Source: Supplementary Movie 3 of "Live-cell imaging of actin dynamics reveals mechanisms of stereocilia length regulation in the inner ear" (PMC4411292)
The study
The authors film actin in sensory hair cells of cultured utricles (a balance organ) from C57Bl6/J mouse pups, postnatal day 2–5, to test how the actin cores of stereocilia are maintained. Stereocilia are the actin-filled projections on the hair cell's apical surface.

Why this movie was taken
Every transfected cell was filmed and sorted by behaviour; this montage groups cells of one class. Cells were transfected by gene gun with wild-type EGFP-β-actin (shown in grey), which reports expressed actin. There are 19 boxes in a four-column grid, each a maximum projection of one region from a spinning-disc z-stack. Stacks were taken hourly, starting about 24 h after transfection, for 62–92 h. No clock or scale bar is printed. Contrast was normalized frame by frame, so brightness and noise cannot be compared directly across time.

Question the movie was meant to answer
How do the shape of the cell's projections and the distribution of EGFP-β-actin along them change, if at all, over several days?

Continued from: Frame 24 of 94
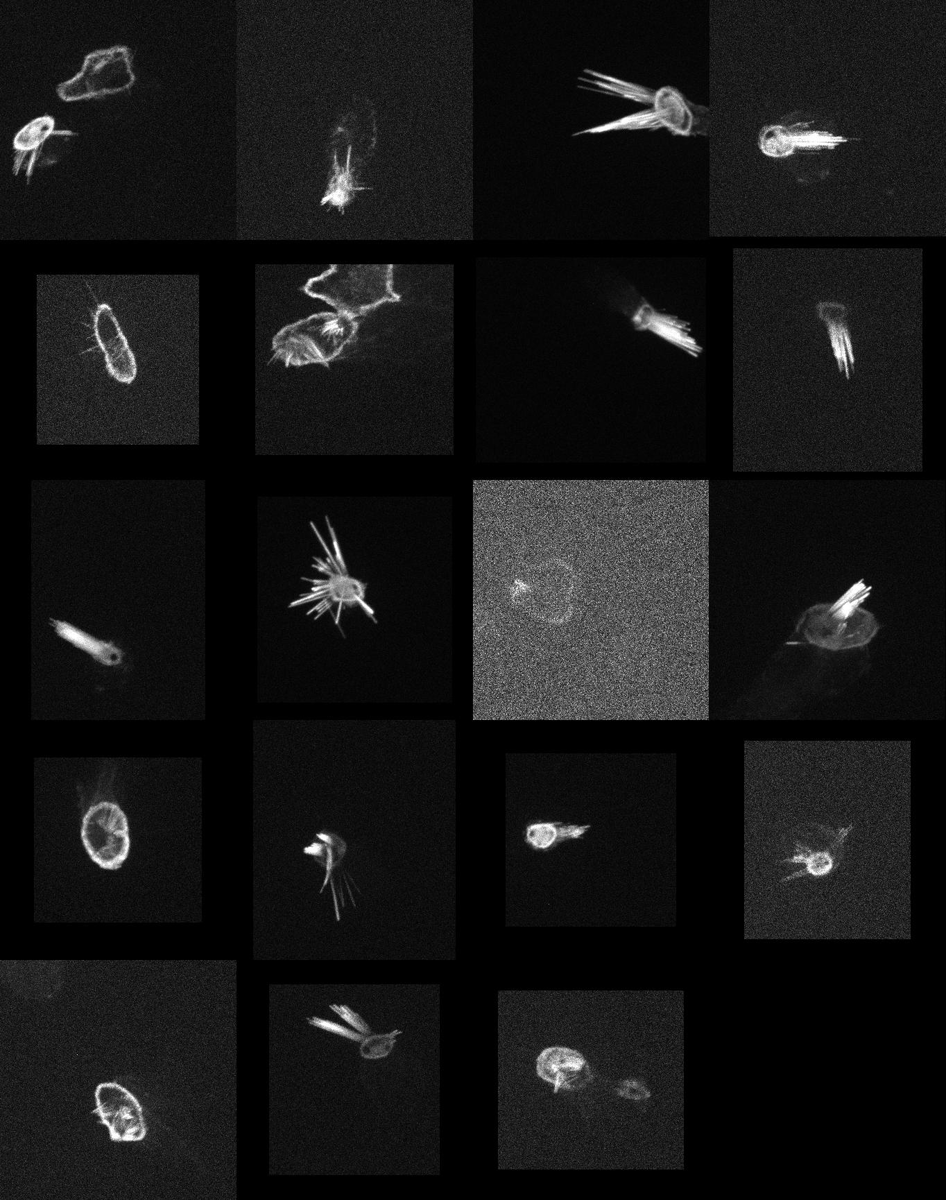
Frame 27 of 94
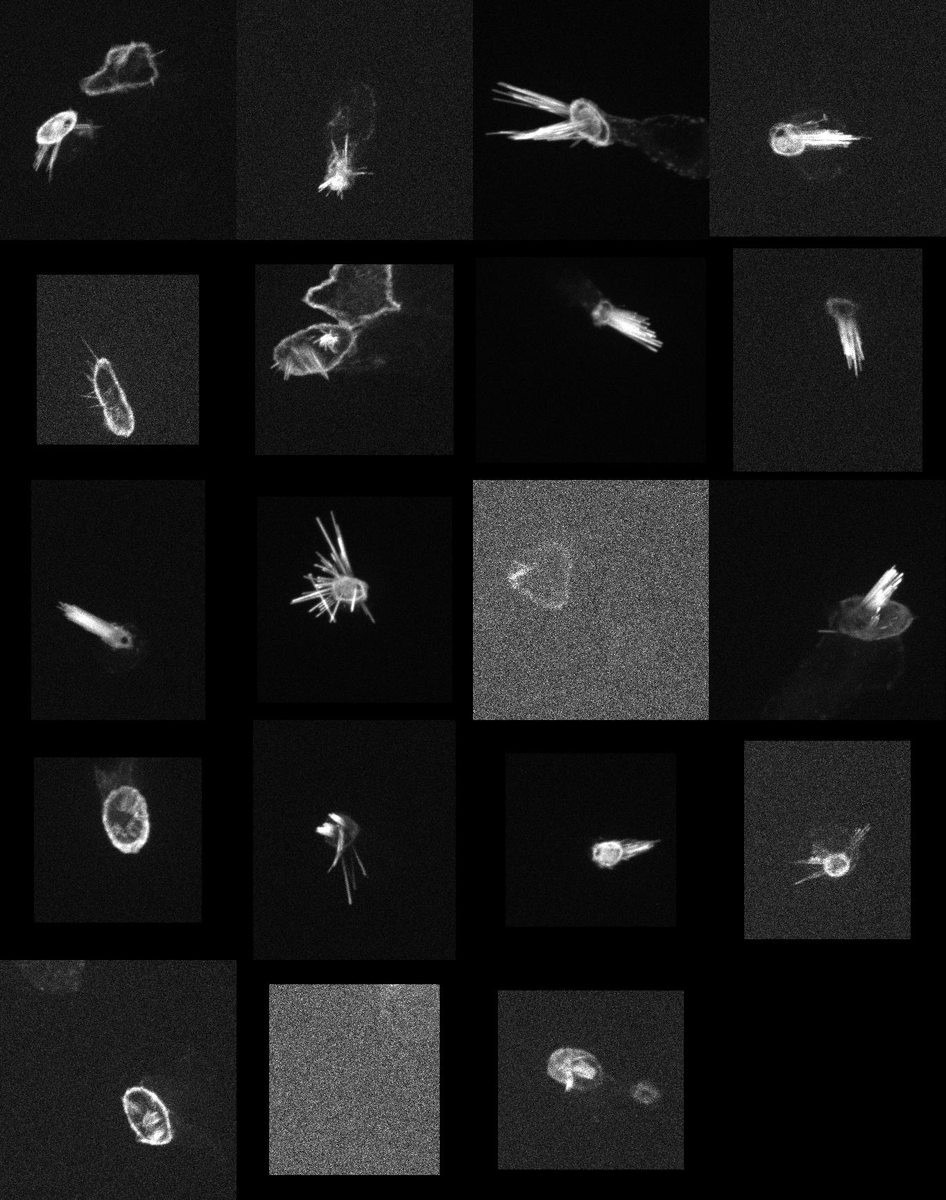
The hair cells carry their stereocilia cores intact through another three hours of drift. The bundle with two parallel groups of shafts leaves view progressively, its shafts first and its apical ring last, so it moved out of the crop rather than disassembling. The splayed cell shifts the other way and exposes a flask-shaped body, typical of hair cells. EGFP-β-actin faintly traces that body's cortex but is far stronger in the bundle and apical ring, as expected where filaments are densely packed.

The lobed cell's tuft packs into a denser, brighter cluster of short parallel bundles, which supports a nascent hair bundle rather than loose cortical actin. Its parallel cortical streaks remain beside it.

The hair-thin processes on the narrow elongated apex persist even as that cell jumps, with the end one still long, so they last for hours, though they could still be filopodium- or microvillus-like.

The rounded apex fills part of its dark interior with strands and patches, and the streaked elongated apex rounds its blunt end, perhaps as tension redistributes around its rim. Refocusing could contribute to both.

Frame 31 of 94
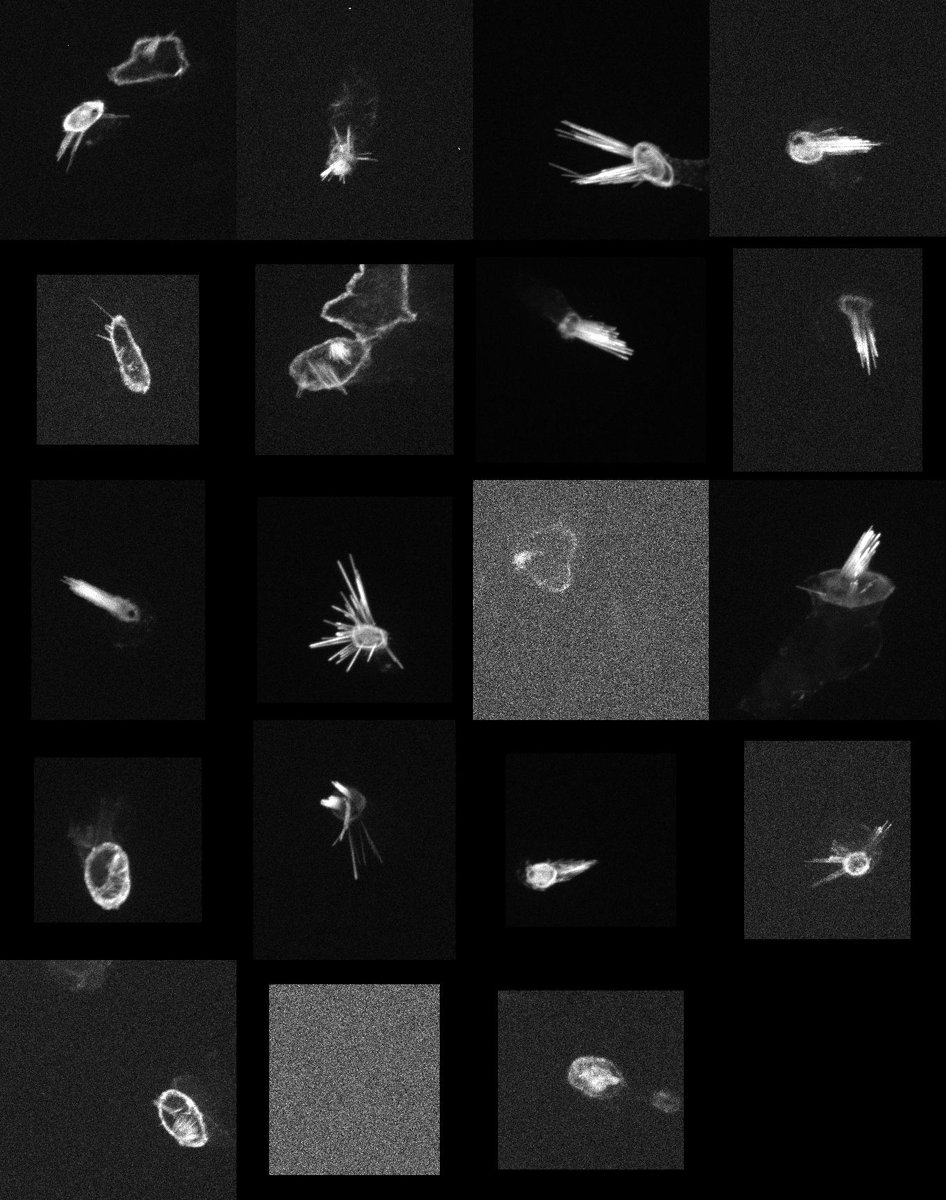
The immature-looking bundles keep extending over four hours, while cortical actin in other apices reorganizes. The spiky cell's longest shafts gain about 6% in projected length and the small ringed cell's side shafts about a tenth, still labelled along the new length. In the ringed cell, the opposite group of shafts is now brightest toward its distal part, which fits assembly at barbed ends. The splayed cell and the fan hold nearly constant length in the same hours, so growth differs between cells. One cell with an upright bundle now shows its faint flask-shaped body beneath the apex, which supports hair-cell identity.

The lobed cell's tuft thickens into a rounded, fibrous cluster while its cortical streaks persist.

In the streaked elongated apex, gathered actin resolves into parallel transverse stripes at one end, and a cable spans the apex, probably as crosslinkers and myosin align cortical filaments. In the loose pair the larger cell's wedge-shaped actin masses consolidate into one granular patch; tilt or focus could contribute to both.

The narrow apex keeps its long end process but shows fewer side processes, which fits retraction of labile, filopodium- or microvillus-like extensions.

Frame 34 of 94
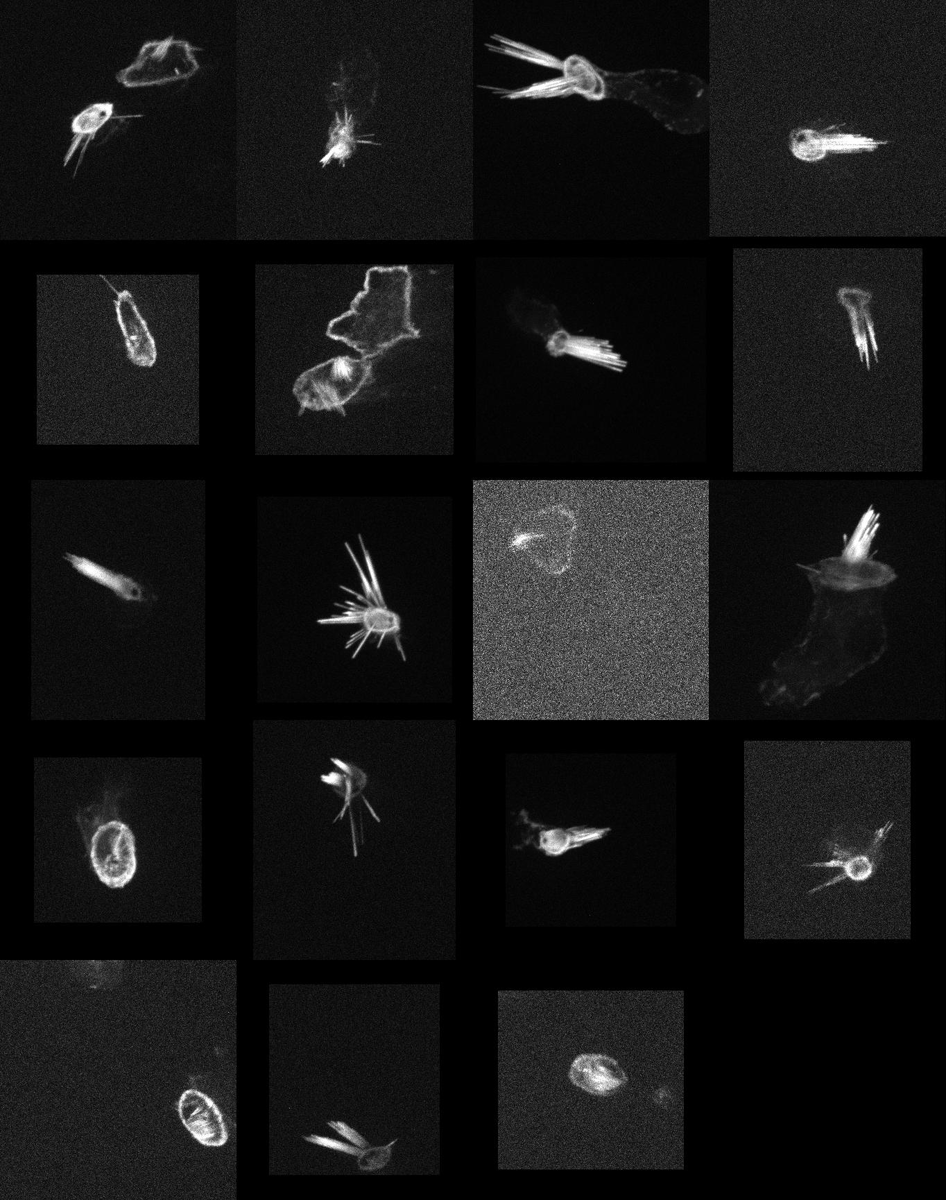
The stereocilia cores stay intact for three more hours. The bundle with two parallel groups of shafts, gone from view for several hours, returns whole within the last hour with both groups and its apical ring, which confirms that it had drifted out rather than disassembled. In the same hour the splayed cell jumps back and exposes its flask-shaped body. There EGFP-β-actin forms a sparse, patchy cortex, far weaker than in the crosslinked cores.

The edge cluster on the faint cell, the neighbour of the pair that vanished, elongates hour by hour into a short bundle lying partly across its apex. Actin assembly at barbed ends could extend it, as in a growing bundle, but tilting into the projection plane or better focus could look similar.

Less ordered actin stays labile. The narrow apex loses most of its remaining side processes while its end process persists, so these extensions are retracted individually. The other cell's granular patch resolves into aligned streaks, perhaps through bundling, while the transverse stripes in the elongated apex endure.

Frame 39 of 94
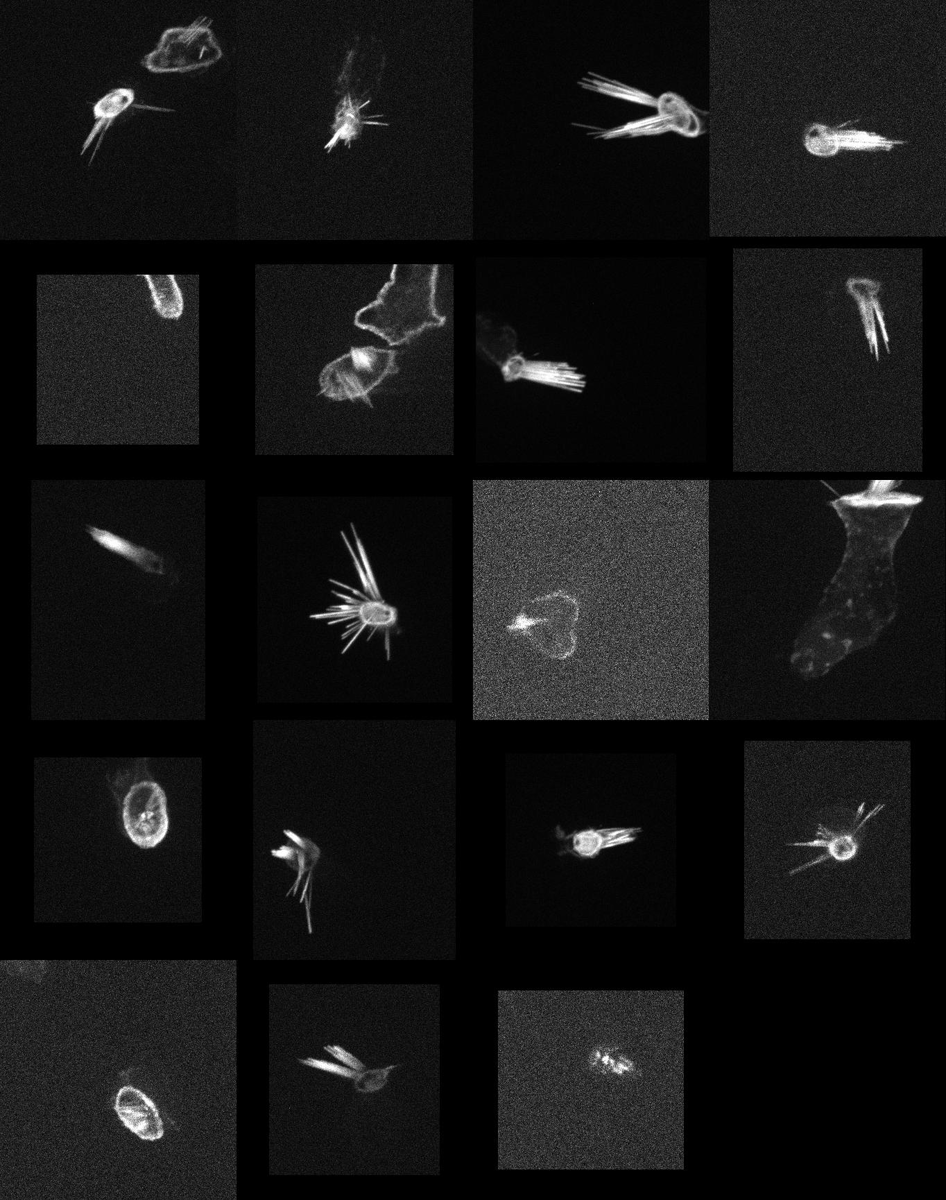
One apical surface probably starts to leave the imaged volume while the stereocilia bundles around it endure. In the loose pair, the smaller cell has just faded out without changing shape. The streaked larger cell keeps its oval rim for two hours, turns ragged over the next two, and ends as a cluster of puncta. Because the partner dimmed first and both lie in one patch of epithelium, sinking below the stack explains this more simply than collapse of one cell's actin belt, although cell death is not excluded.

The splayed, fan-shaped and spiky bundles keep their shaft arrangement. The small ringed apex extends its side process toward its irregular neighbour, by almost half in five hours. The lobed cell's tuft draws into a wedge pointing at its rim, as shafts that align and lean over would.

The upright-bundle cell shifts and tilts until its apex lies edge-on as a dense plate, probably the cuticular plate and junctional ring. Puncta stand out in its body, possibly actin patches or vesicles, but contrast rescaling as the bundle leaves view could exaggerate them.

In the rounded apex, strands gather into a central focus with radiating fibres, as myosin-driven contraction could produce. The faint cell's edge cluster survives a large displacement without clear further growth.

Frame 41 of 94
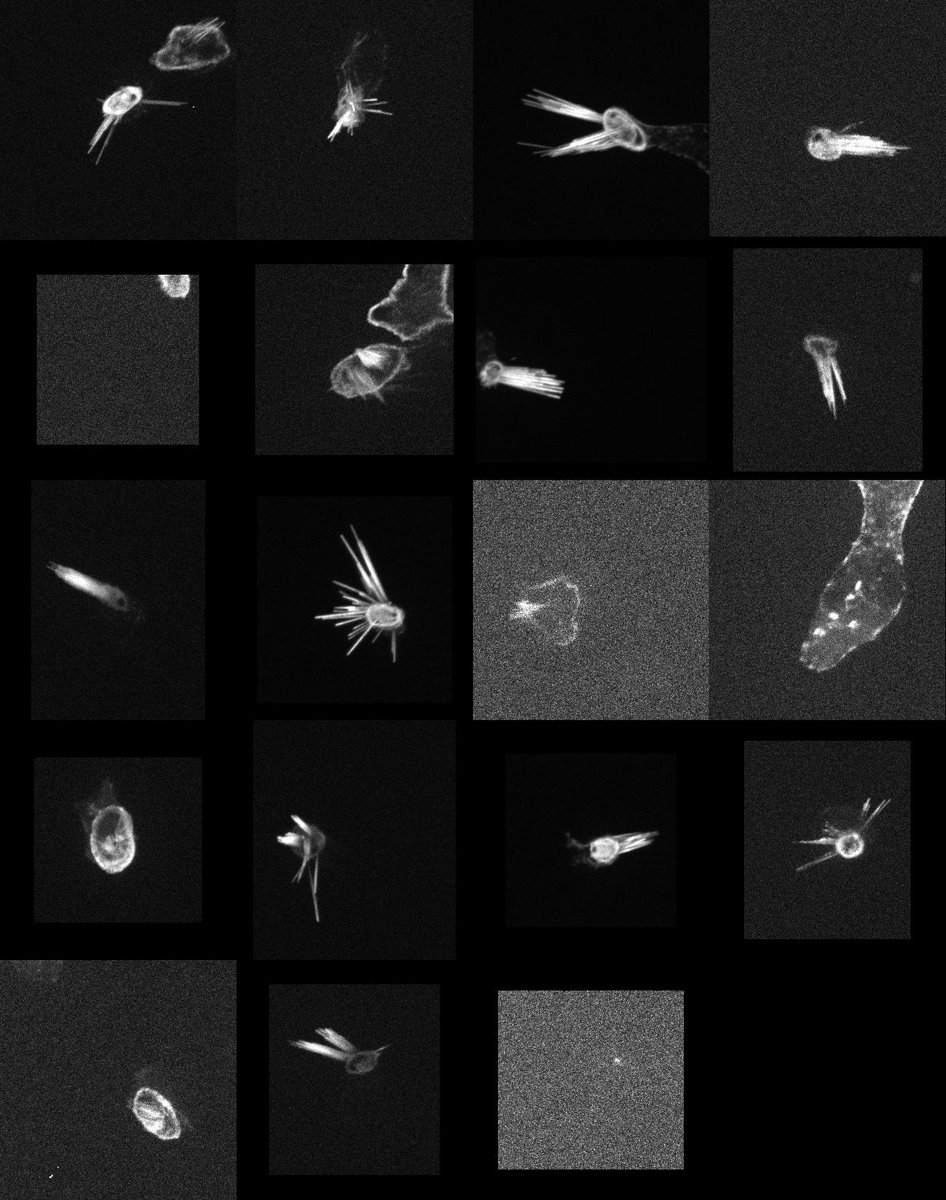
The fading apical surface in the loose pair loses nearly all its visible actin in two hours: its cluster of puncta thins within the first hour, then dwindles to a single punctum in about the same place. Without lateral displacement, sinking below the imaged volume remains the likelier cause, with the punctum the last part still within the stack. Extrusion or death would look similar.

The stereocilia cores persist. The splayed cell shifts and exposes its body again, and another slender bundle moves in the second hour, yet both retain their shaft groups and EGFP-β-actin along their shafts. The lobed cell's wedge-shaped tuft lengthens slightly.

In the flask-shaped cell, the apex drifts out of view, so contrast rescaling explains the body's sudden brightness. The puncta remain, some elongated, above a patchy cortex. They are therefore real local accumulations, perhaps actin aggregates or vesicle-associated actin, though increased recruitment cannot be inferred.

The faint cell's edge cluster spreads into a broader, star-like tuft, perhaps as its protrusions splay or tilt. The rounded apex's central focus loosens, suggesting that any contraction was temporary.

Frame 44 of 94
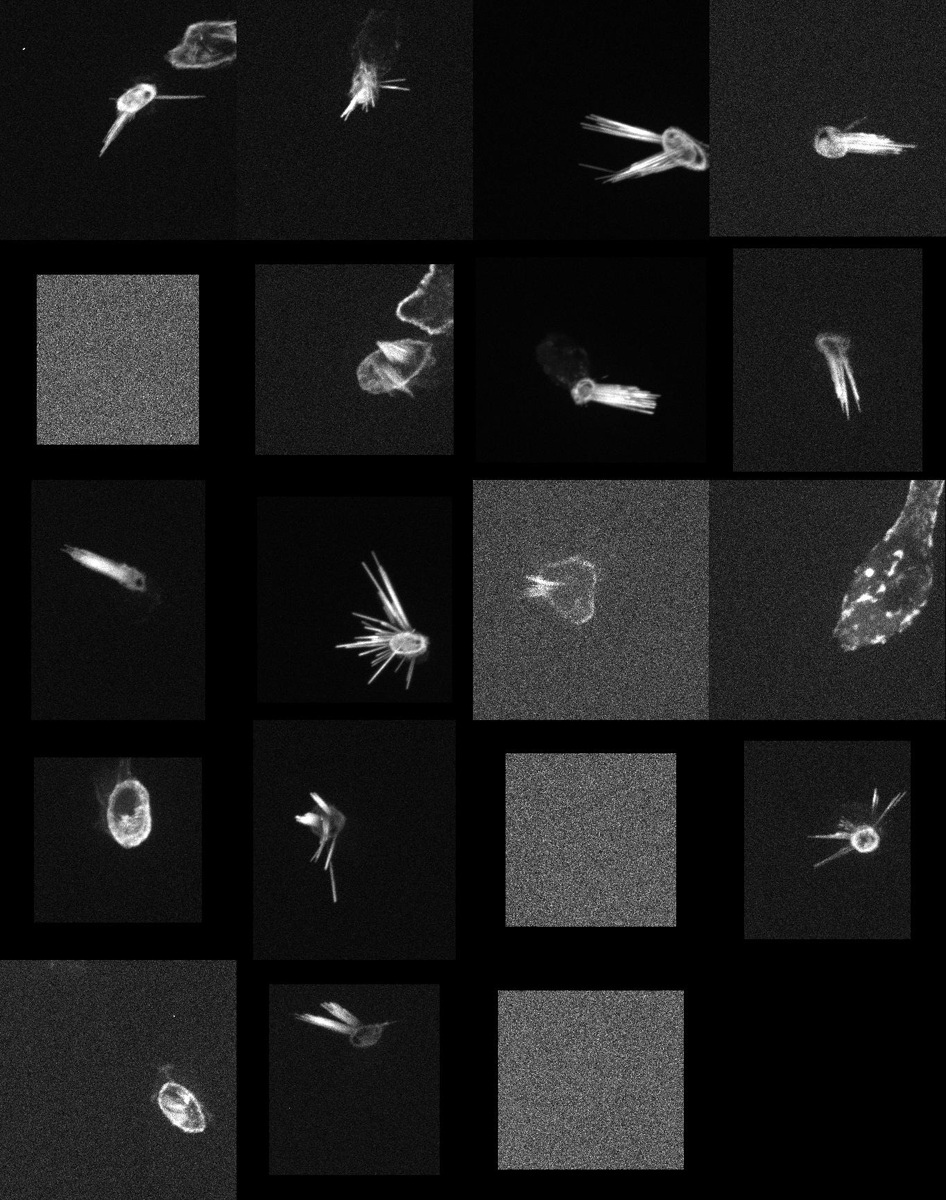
The older stereocilia bundles reach a near-constant length over these three hours, and one hair cell leaves view without obvious breakdown of its shafts. In another ringed bundle with a dark spot in its apex, the apical ring blurs and is lost first, leaving intact shafts. By the next hour only short distal-looking segments remain, and then nothing. Base-first loss accompanied by sideways movement fits a cell sinking below the imaged volume better than tip depolymerization, though cell death cannot be excluded. The splayed and spiky cells change by only about 1% in shaft length, so their growth has slowed.

The lobed cell's tuft continues to lengthen, by about a tenth, into a pointed wedge of aligned shafts that reaches its rim. Its width stays similar, which fits shafts elongating together.

The flask-shaped cell gains more numerous and elongated internal puncta hour by hour, and its cortex grows patchier. This progression suggests continuing actin aggregation, perhaps from stress, although new optical planes may contribute. In the rounded apex, the strands clear from one end and a broad meshwork remains at the other, either through contraction or as a cuticular plate assembles asymmetrically.

The fading apex's last punctum vanishes within the first hour and does not return in this interval.

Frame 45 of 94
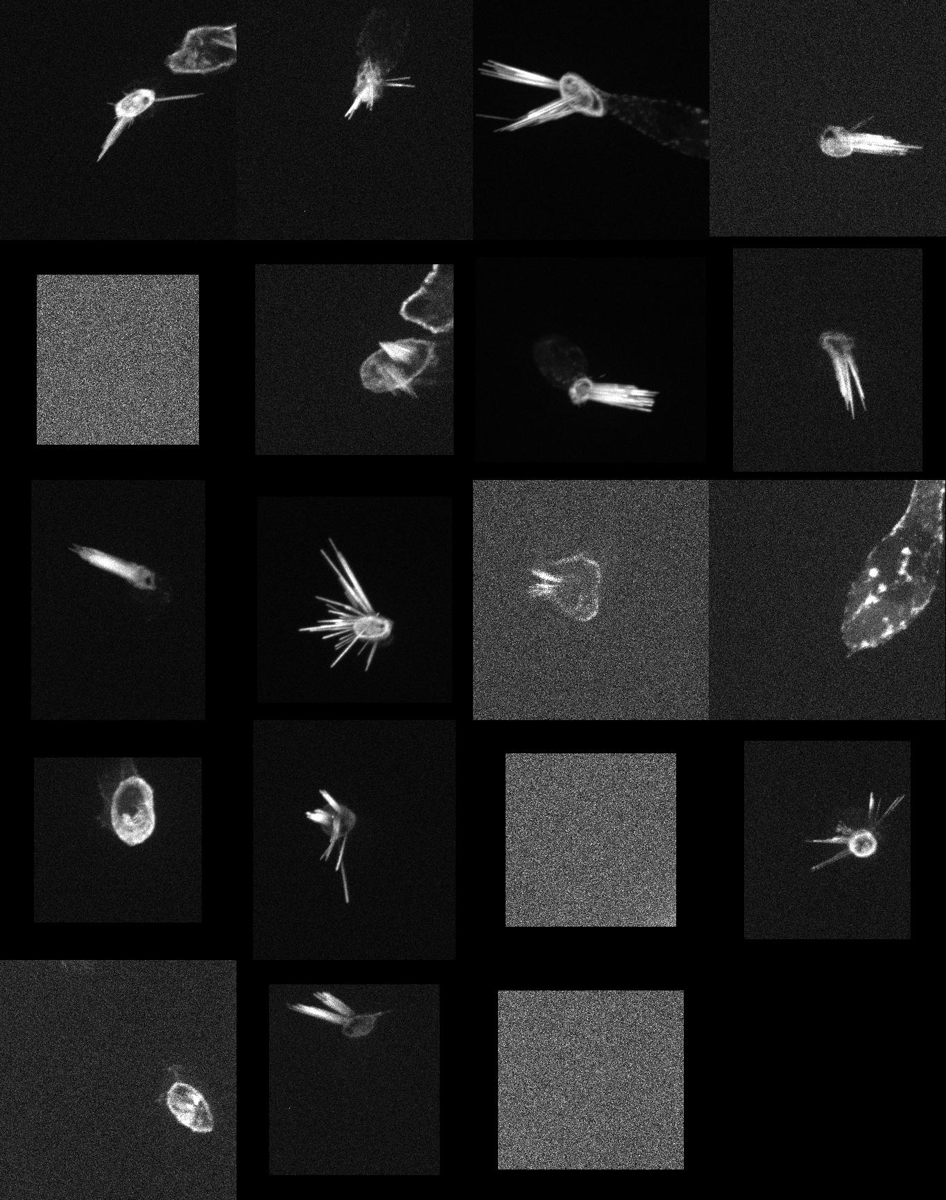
The stereocilia cores ride through another hour of movement without visible change in length. The splayed cell jumps back into fuller view with both diverging shaft groups intact, and the spiky cell shifts with its long and short shafts in the same order and its dark, probable fonticulus still at one end of the apex. Each bundle moves together with its apical surface, as expected if rootlets anchor the shafts in the cuticular plate, so this is displacement rather than growth or disassembly.

The splayed cell's newly exposed body carries EGFP-β-actin as sparse puncta along its cortex. Some cortical patchiness therefore coexists with an intact bundle, so it is not by itself evidence of stress. The flask-shaped cell differs in its large internal puncta, which keep roughly the same grouping this hour without clear further growth, suggesting persistent aggregates rather than rapidly moving vesicles. In the rounded apex, the actin mass stays at one end, so that asymmetry has outlasted a single time point.

